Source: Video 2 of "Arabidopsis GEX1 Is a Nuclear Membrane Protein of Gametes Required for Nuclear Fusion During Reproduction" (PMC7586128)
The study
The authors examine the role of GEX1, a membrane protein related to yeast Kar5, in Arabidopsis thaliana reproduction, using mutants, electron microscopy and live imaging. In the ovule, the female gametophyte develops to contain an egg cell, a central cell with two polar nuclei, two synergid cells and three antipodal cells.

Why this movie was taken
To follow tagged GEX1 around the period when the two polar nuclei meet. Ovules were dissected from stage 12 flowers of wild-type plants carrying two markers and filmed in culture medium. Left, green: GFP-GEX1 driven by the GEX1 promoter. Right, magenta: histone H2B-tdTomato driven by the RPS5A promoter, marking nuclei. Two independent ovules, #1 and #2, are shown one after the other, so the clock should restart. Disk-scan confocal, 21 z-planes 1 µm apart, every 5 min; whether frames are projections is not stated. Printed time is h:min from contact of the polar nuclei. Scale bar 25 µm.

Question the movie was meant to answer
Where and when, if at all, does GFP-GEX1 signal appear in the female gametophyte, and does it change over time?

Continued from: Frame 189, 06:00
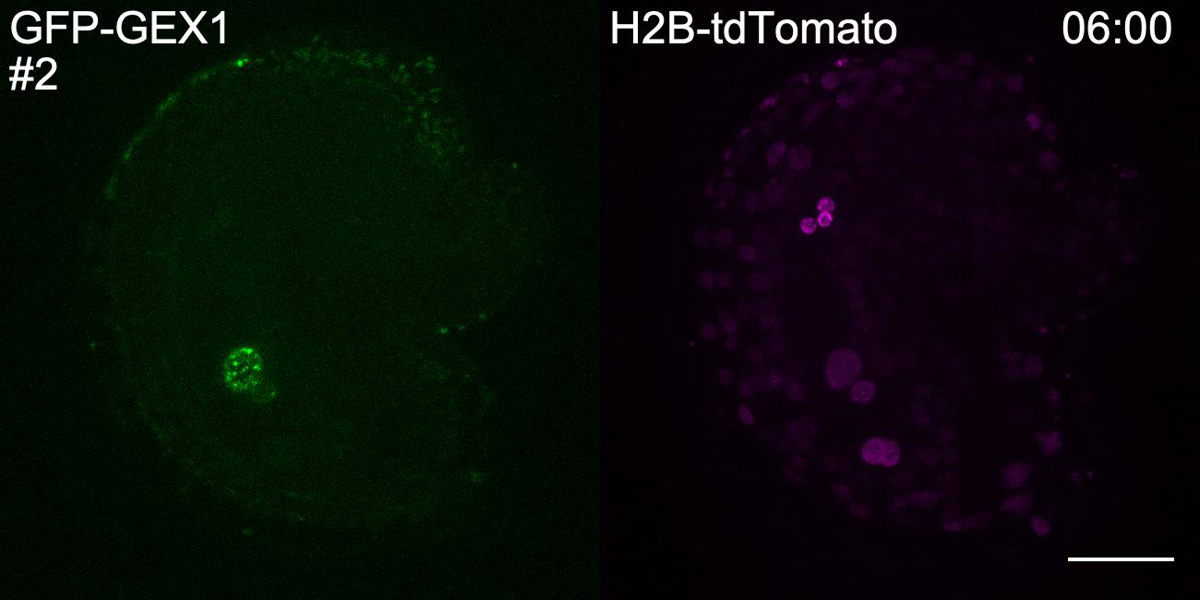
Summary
The central cell brings two haploid polar nuclei together and, in other work, fuses them before fertilization. In both ovules the nuclei started near opposite ends of the gametophyte and converged around the probable vacuole, with a late rush by the chalazal one, probably driven by actin. GFP-GEX1 was undetectable before contact. It emerged at the paired nuclei at about 00:35-00:45, formed rims by 01:05-01:35 and gained puncta by 01:30-02:35, consistent with loading into the nuclear envelope. The pair moved toward the egg nucleus. The egg nucleus was weaker and slower to brighten: it became visible at about 00:40-01:00 in #1, nearly with the polar pair, but at about 02:05-02:25 in #2. Synergids showed no clear signal; two antipodals of #2 gained a weak, rimless one. In #2 two lobes stayed visible until about 04:45, then became one compact nucleus by 05:25. In #1 two GEX1 rims still overlapped at 02:20, and a line of puncta crossed the compact nucleus until about 04:40. Fusion is probable in both, but outlines and overlap in depth cannot prove it.

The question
GFP-GEX1 appears at the two polar nuclei of the central cell soon after they touch, and at the probable egg nucleus either almost together with them or over an hour later. It strengthens over hours and becomes punctate. The movie answers where and when for detectable signal: both ovules lack a rim at -01:45/-01:50 and just after contact (00:15, 00:10), whereas 02:15 and 02:10 show it and 06:00 in #2 shows dense puncta. Contact is not a strict trigger. In one ovule of the paper's companion movie a faint rim marks the micropylar polar nucleus about 15-20 min before contact, and a review reports GEX1 first in the central cell shortly before close contact, then in the egg [PMC10609895]. GFP maturation and the detection limit could hide earlier protein. Two ovules are few, and wild-type imaging cannot show that GEX1 causes fusion.

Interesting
First, the egg nucleus gains GEX1 although it is not fusing with a polar nucleus. It may be preparing for sperm nuclear fusion, which fails when gex1 female gametophytes are fertilized by gex1 pollen [PMC10609895]. I am confident of the signal, and fairly confident of the purpose. Egg-specific GEX1 depletion followed by pollination with gex1 pollen would test it.

Second, GEX1 gathers into puncta that later thin out on the central nucleus in #1 while those on its egg persist; in #2 the central-cell puncta persist to 06:00. The apparent loss from the #2 egg is probably depth, because its histone signal falls even more. Puncta could be working assemblies or tag aggregates. Their presence is clear; their meaning is uncertain. Super-resolution imaging with an envelope marker, another tag and photobleaching recovery would help.

Third, #2's polar nuclei remain two-lobed, with a band of GEX1 between them, for over four hours after contact. Both ovules of the companion movie also keep two GEX1 compartments for hours after contact. This fits other cultured ovules, where polar nuclei attach about 4 h and fuse about 12 h after the third mitosis [PMC7997040]. Envelope merger may be slow, or a narrow early bridge may be unseen. I am fairly sure of the delay. Photoactivating a freely diffusing nuclear protein in one nucleus and watching for transfer, backed by electron microscopy, would time fusion.

